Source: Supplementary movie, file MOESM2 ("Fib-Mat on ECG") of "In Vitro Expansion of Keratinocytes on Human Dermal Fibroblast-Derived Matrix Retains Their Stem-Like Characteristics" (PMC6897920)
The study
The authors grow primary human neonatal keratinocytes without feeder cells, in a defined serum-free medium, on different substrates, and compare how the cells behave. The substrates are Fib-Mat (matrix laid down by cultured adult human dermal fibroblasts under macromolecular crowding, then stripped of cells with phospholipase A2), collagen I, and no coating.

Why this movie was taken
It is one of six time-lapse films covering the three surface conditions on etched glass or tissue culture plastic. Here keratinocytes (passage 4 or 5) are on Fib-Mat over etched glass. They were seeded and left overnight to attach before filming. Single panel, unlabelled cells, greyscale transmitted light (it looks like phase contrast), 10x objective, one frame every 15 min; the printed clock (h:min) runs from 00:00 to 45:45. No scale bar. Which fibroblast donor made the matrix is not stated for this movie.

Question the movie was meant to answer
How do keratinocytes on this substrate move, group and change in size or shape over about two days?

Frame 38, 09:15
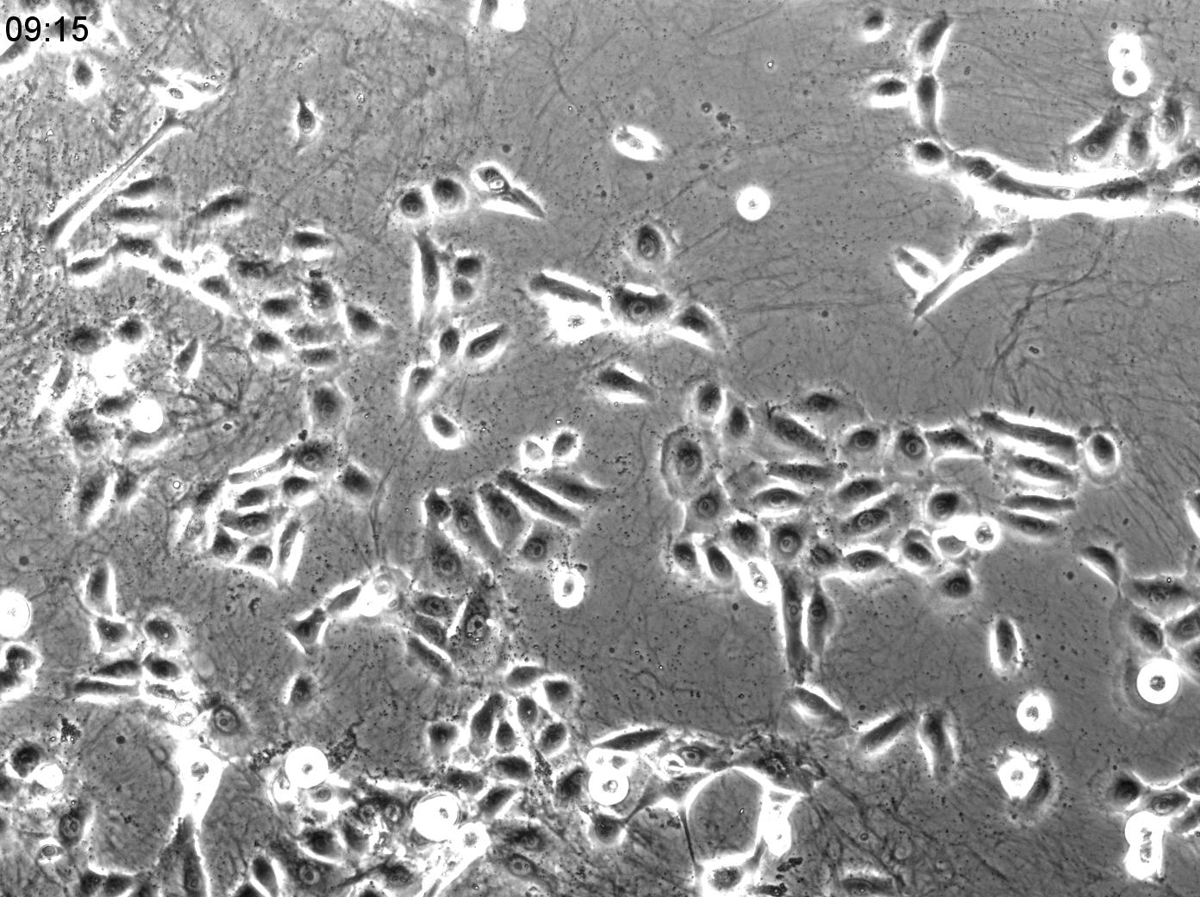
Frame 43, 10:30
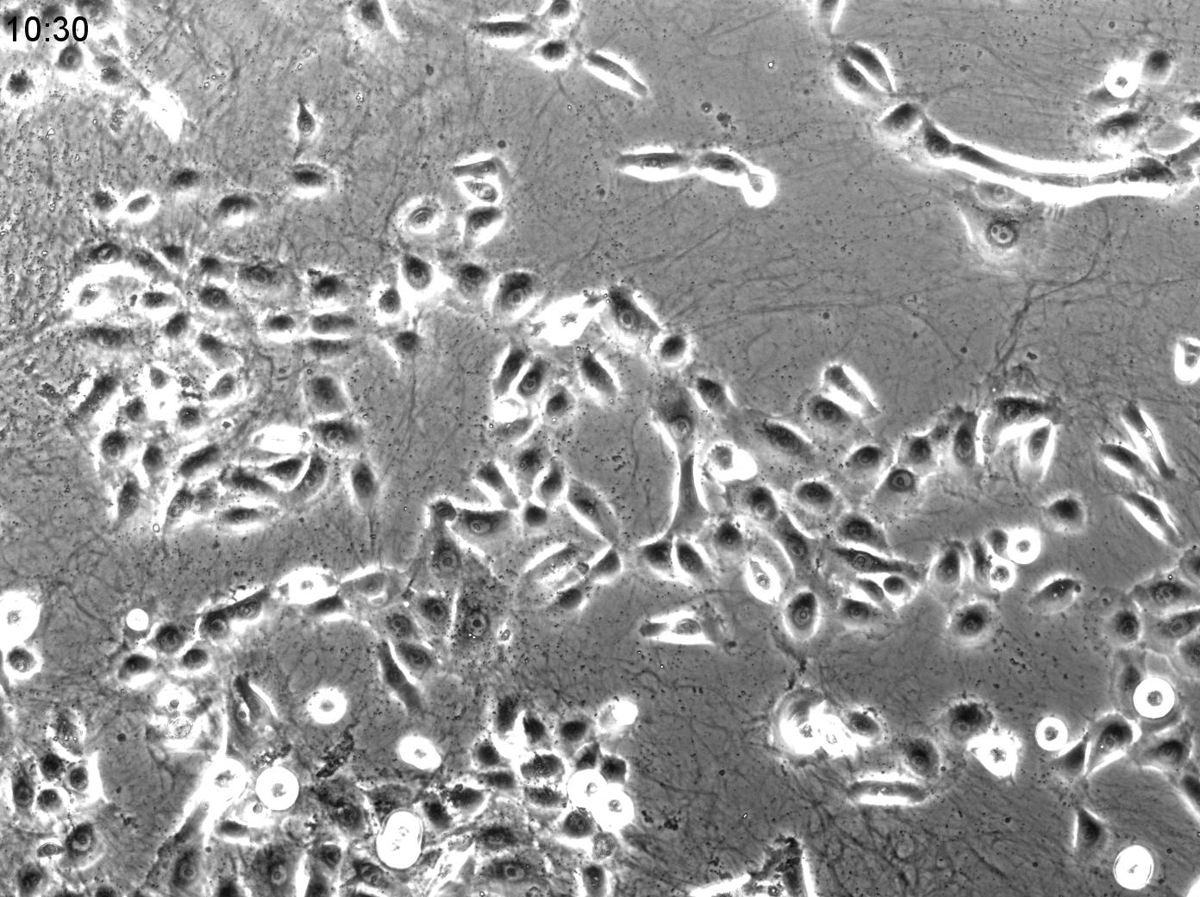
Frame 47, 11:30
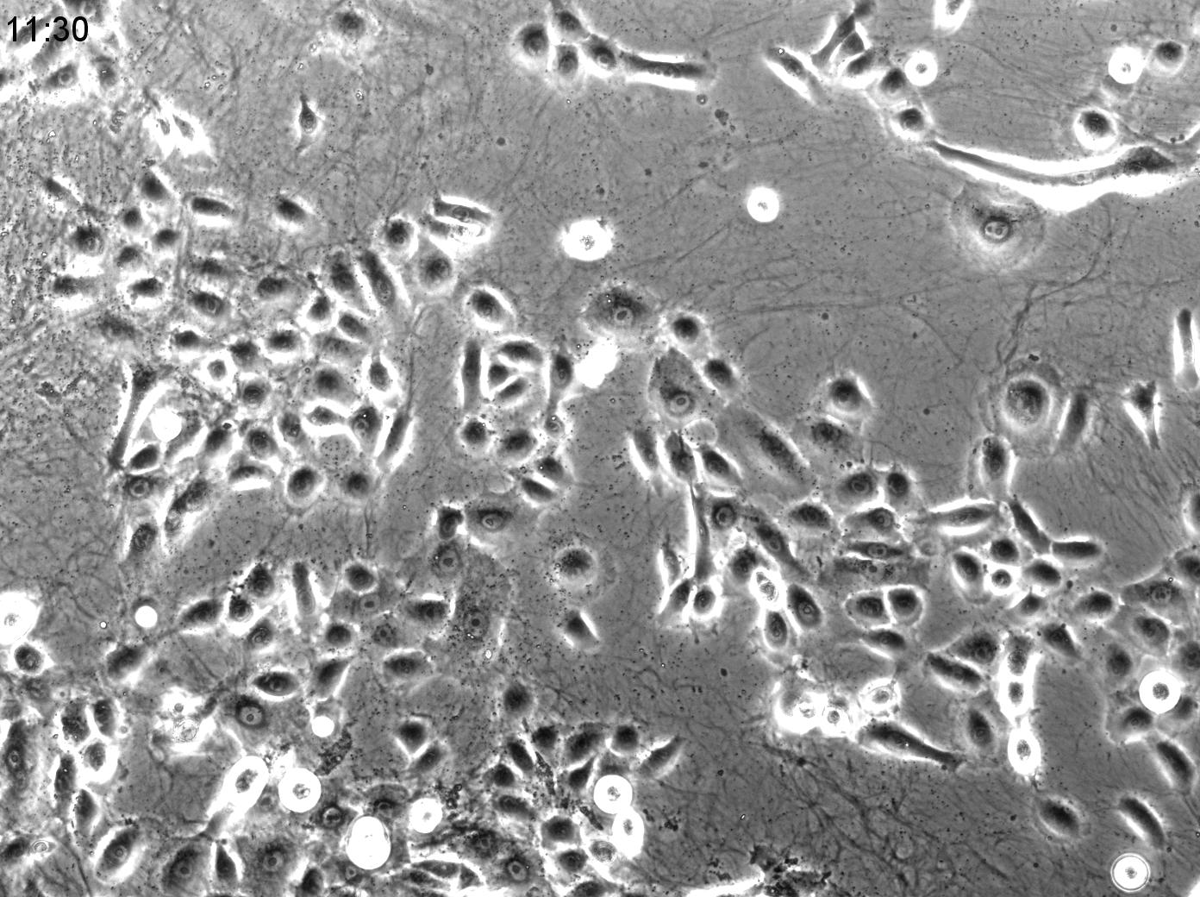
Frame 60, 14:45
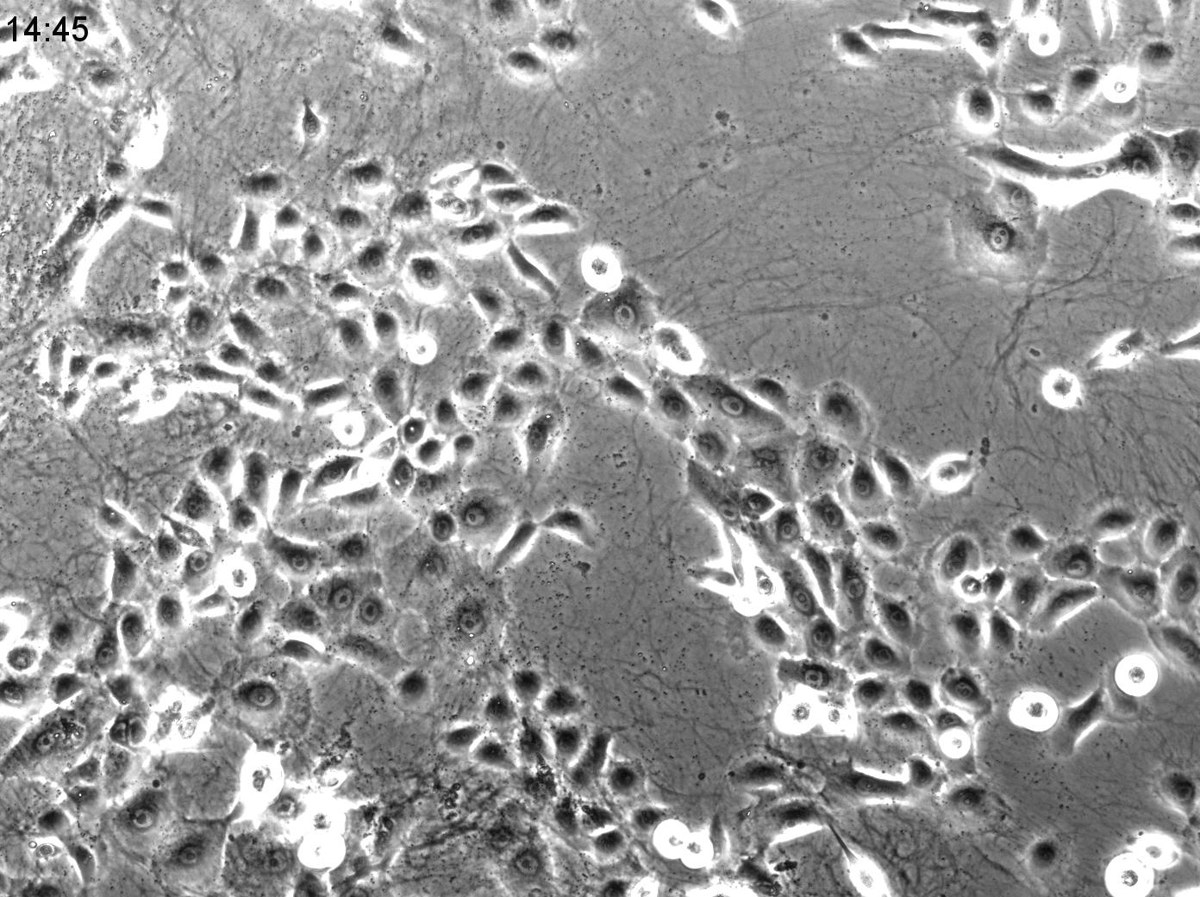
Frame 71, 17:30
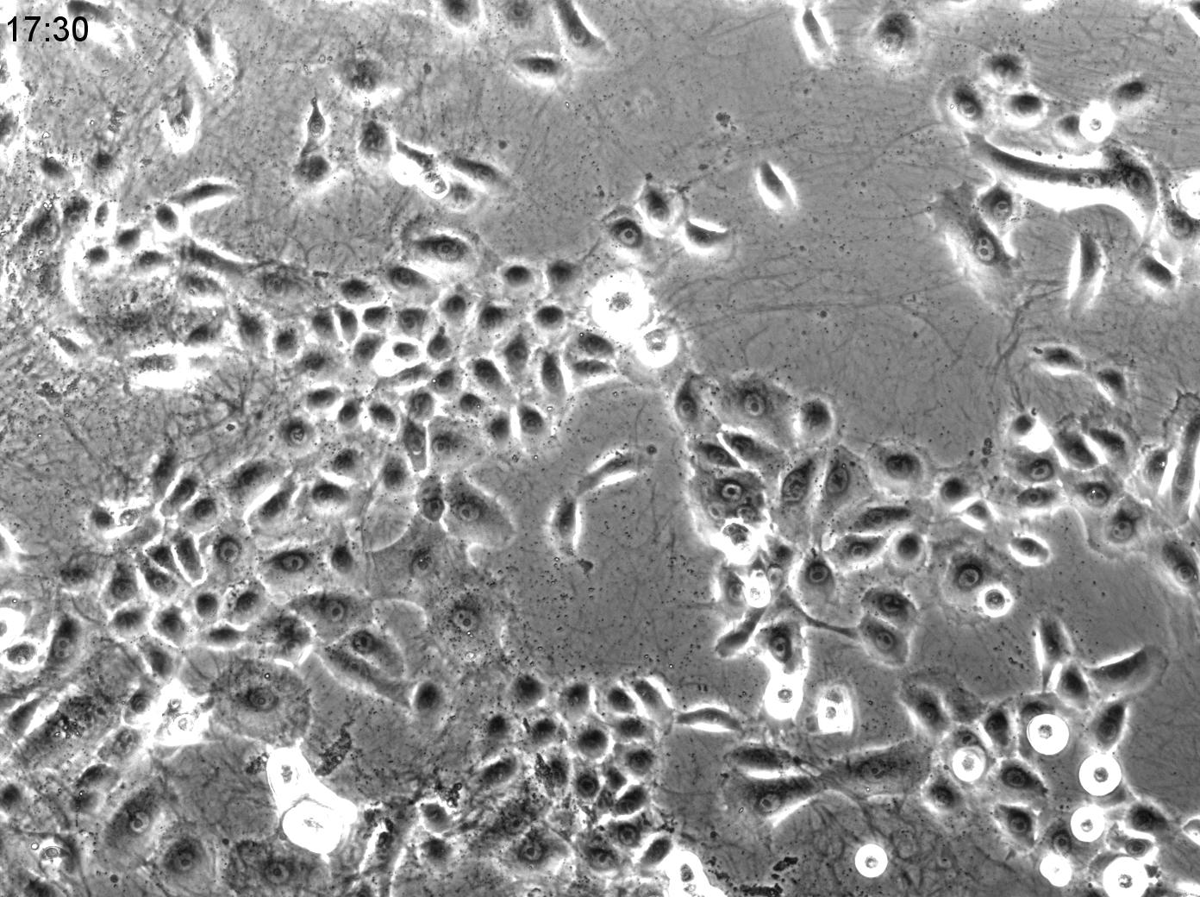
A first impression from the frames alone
Long-lived bright masses form where cells were stretched and recoiled, then stay put. Seen: near the lower edge, stretched cells frame bare matrix at 09:00-09:15. They recoil by 10:00, leaving bright bodies that later become the largest mass. The stretched file on the right-hand group's left margin (13:00) contracts by 14:15 and remains a bright bundle to the end. The bridge to the central patch becomes a bright body by about 15:30 and holds its place for some 30 h. The long upper-right cable and the curved band at the left edge (34:30-37:00) also give way to bright masses. Inference: masses may be seeded where tension fails, with recoiled cells staying rounded, trapping neighbours and acting as fixed knots. Earlier notes treated them only as dying or piled cells. Established: loss of spreading can promote keratinocyte differentiation or death. Random accumulation of dying cells remains possible.

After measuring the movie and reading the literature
Bright cell clumps often form without snapping
In a film of human skin cells, bright clumps can last for a day or more, but at six of eight clump sites followed by eye bright rounded cells were there before any stretched cell snapped, or no snapping was seen at all.

The deciding test is missing. Whether bright masses favour earlier stretched margins needs a blind, matched comparison; my detectors missed arches visible by eye, so their null result is discarded. Cell death, differentiation and tension cannot be read from an unlabelled film. What follows is the order of events at eight sites, judged by one unblinded viewer.

Human keratinocytes on fibroblast matrix do build lasting bright masses. The stage is steady and no frame repeats, although clipping exaggerates size. Nineteen bright patches lasted at least ten hours. "Stay put" is only partly right: two of four bodies traced forward stayed within 20 pixels, two moved further.

At four of eight sites no rupture is seen near the mass. The bridge body is a loose round cell that settles on a large flat cell, which then retracts. The upper-right cable is there from the first frame, shortens slowly and collects round bodies. Two further masses arrive already bright. At two of eight, the lower-edge arches, threads do snap, but bright bodies are present beforehand. One site, the file on the right group's margin, goes from stretched to bright within about half an hour, although bright cells were already in it and below it. The left-edge site is cut by the frame.

Several observations go against my reading. In the right arch a darker cell recoils and appears to round up, so the lasting pair probably contains a recoiled cell. In the left arch stretching had begun when the bright body appeared, and a tethered cell rounds as its tethers disappear before joining the mass. Loss of tethers may therefore feed masses at three sites; it is not required at four.

Lasting masses are seen in three of the five other films. On uncoated glass one grows by heaping inside an intact island and one cell contracts in place. A bright pile is present early and persists on collagen-coated glass. No clear recoil-then-mass event was recognised in crops of three films; stretched cables on Fib-Mat plastic were not followed.

The best reading is ordinary: rounded or heaped cells gather, are moved by neighbours, and are sometimes repositioned or joined by recoiling cells. The cause is untested. The source paper shows involucrin-positive cells on all substrates but these cannot be matched to masses; its passages and supplement text that I read do not discuss them. Related work on monolayer rupture and on restricted spreading was found but not opened, so no novelty is claimed from it.

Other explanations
(a) Tension failure seeds masses (first reader). For: file, 1 of 8 sites; partial contribution at both arches through recoiled or released cells. Against: no rupture at 4 of 8 sites; bright bodies before the snap at 2 of 8. As a general rule about 15%; as a contributor at one or more sites about 70%. (b) Reverse order: a rounded, tethered body marks the anchor of an arch that later snaps. For: 2 of 2 arches had a bright body before the snap. Against: order relative to the start of stretching is clear in only 1 of 2. About 25%, compatible with the best explanation. (c) Random settling of drifting dead cells as the whole story. For: bridge body, mobile doublet. Against: heaping of attached neighbours. About 15%. (d) Display artefact: under 5%; bodies show internal detail and can be followed, clipping only exaggerates size.

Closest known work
The only paper opened is the source, PMC6897920: same films, reports motility and pseudo-colonies but, in the passages read, not the origin of bright masses. What is left beyond it is only the by-eye order of events at eight sites. Not opened, search titles and openings only: PMC11525174, rupture strength of stretched monolayers (same: strained epithelium ruptures; keratinocyte clumps not mentioned in the opening); PMC3206954 and PMC6336537, restricted spreading promotes terminal differentiation of human epidermal stem cells (same idea for rounded cells; engineered substrates); PMC9810539, assembled keratinocyte clusters in suspension; PMC5849617, keratinocyte delamination into a suprabasal layer. Because these were not opened, I do not claim novelty from differences with them.

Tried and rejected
Dark-cell elongation detector missed the obvious arches and file. Bright-fringe detector: 3 of 16 masses preceded by a fringe against 18.6% of matched cells, p=0.60, but it caught 0 of 5 and 0 of 4 arch frames, 6 of 10 file frames, 19 of 24 cable frames, 0 of 18 left-band frames and 1 of 9 bridge frames; it failed its controls, so this null is not evidence either way. First tracking run returned nothing. Repeat tracks are nearest-neighbour and switched bodies ('LL roundA' merged with the recoiled body; 'pair' moved to the bundle; the bridge back-trace jumps before about f28), so origins rest on viewed frames. Zero counts in TCP films rejected as display-limited. One viewer, unblinded.

